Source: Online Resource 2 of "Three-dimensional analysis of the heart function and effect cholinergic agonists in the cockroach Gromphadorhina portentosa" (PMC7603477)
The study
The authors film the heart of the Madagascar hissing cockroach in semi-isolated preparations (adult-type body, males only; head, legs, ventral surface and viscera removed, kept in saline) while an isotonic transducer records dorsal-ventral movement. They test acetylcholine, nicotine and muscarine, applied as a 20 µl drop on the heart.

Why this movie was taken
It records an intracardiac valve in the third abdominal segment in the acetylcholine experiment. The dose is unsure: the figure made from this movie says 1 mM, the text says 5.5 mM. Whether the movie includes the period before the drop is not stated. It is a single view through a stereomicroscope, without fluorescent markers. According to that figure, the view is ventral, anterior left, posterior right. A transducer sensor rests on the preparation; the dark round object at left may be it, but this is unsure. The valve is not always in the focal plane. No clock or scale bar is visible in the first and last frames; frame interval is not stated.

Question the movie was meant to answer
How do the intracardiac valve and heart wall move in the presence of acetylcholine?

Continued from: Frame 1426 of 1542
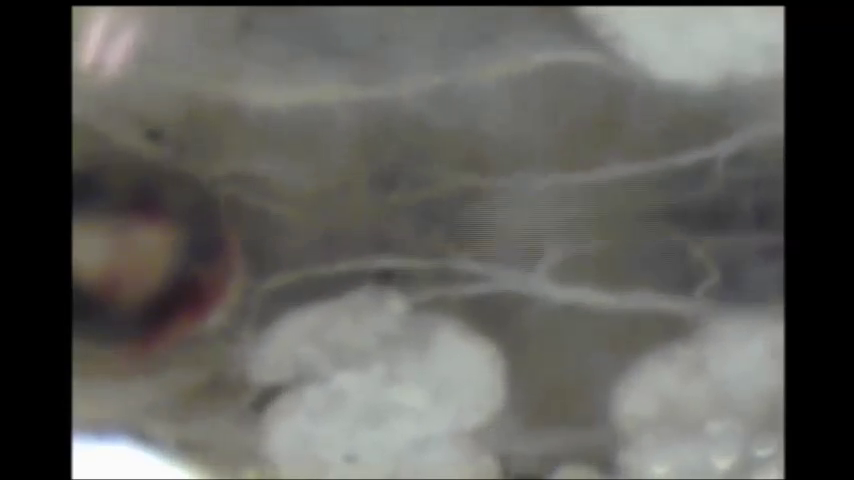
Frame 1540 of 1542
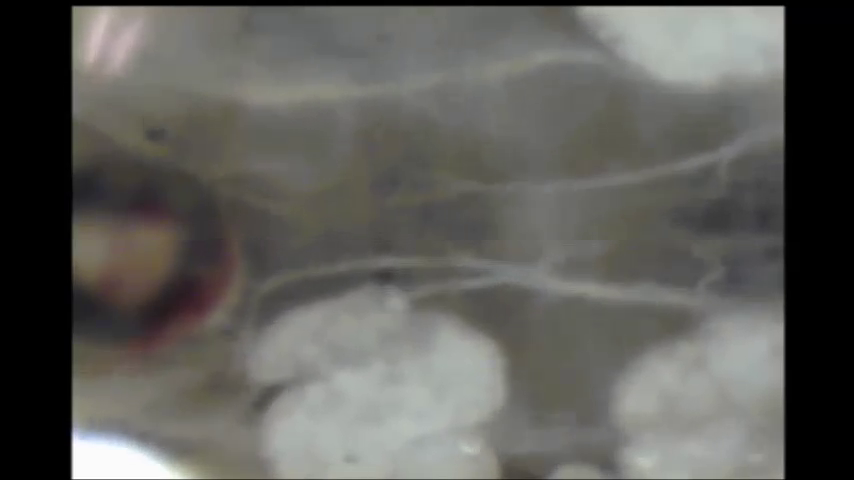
The heart keeps beating fast to the end of the movie, with no sign of slowing back toward its control rhythm. Matching phases recur at 1426, 1483 and 1540 (chamber near its widest, presumed leaflet across or starting forward) and at 1464 and 1521 (tracheae drawn in, leaflet returning). Each later member sits slightly earlier in its cycle, so four beats take just over 57 frames. That gives about 14.5 frames per beat, a rate about 45% above control if playback speed is the same.

At 1501–1507 and 1516–1519 the leaflet stays visible just in front of the small tracheal branch while the wall narrows, so it still comes to rest less far forward than in the control. At 1522 it is streaked by its backward stroke while the tracheae are close together, so its return still begins before visible refilling.

Persistent cholinergic drive to the cardiac neurons is the likely cause of the rate. Width has partly returned, about 10% more than when filming resumed, but the chamber at its widest is still about a fifth narrower than in the control. Each beat moves the wall by about as much as, or slightly less than, before the drug. Pumped volume remains unknown.

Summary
The cockroach heart is a muscular dorsal tube: its wall squeezes hemolymph headward, and flap valves probably limit backflow. In the section titled "Control" (frames 91–544), the wall narrowed and re-expanded about every 21 frames, with small spontaneous variation. Flanking tracheae and fat body moved with it. A presumed valve leaflet hinged near a small tracheal branch swept anteriorly as contraction began (199–205) and was absent in systole (544). It flicked backward at the end of systole (232–235), then turned forward across the lumen as the chamber filled (505–514).

After the "ACh effects" title, the heart beat without pause every 15–16 frames from 637, quickening to about 14.5 by 1426–1540. The tracheae lay closer together even at their widest than in control systole, and spread only partly again by the end. Acetylcholine probably excited cardiac neurons, and perhaps raised wall tone, though neither neurons nor flow were visible.

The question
The movie answers this partly. In acetylcholine the rate is about a third higher at first and 45% higher at the end, if playback speed is unchanged. The wall stays narrow for 9–10 frames per beat, as in control, but is wide for only 5–6 frames instead of 12, so diastole takes the shortening. The flanking tracheae are over a quarter closer together in diastole at first and about a fifth at the end, while each beat moves them about as far or slightly less. The leaflet keeps its order: streaked backward at the end of systole (844, 1522), posterior sheet (847), across (850), forward (853). Later its forward travel looks shorter, and it stays visible in front of the branch in systole (1183–1186, 1501–1507). There is no clock, vehicle control or washout, and the onset is missing. The drop or sensor may have displaced tissue. Leaflet identity, sealing, flow and dorsal-ventral excursion remain unsettled.

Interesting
1. Acetylcholine shortens diastole while systole keeps its length. I am fairly sure of the timing, measured over many beats, but not that filling suffers. Pacing the untreated heart to the same rate while measuring stroke volume would separate rate from drug effects.

2. The heart looks lastingly narrowed (637) and slowly re-widens to the end while the rate keeps rising, so tone and rhythm may be controlled separately. I am fairly sure that the tracheae lie closer, and unsure that wall tone is the cause. A saline drop, and washout with the sensor untouched, would test this.

3. The leaflet flicks backward before visible refilling (211, 235, 1522), then moves forward as the chamber fills (505–514). Elastic recoil or brief backflow could start it, and inflow from the segment behind could turn it. I am fairly sure of the movement, less of the cause. Tracer particles filmed at high speed in adjacent segments would show which.

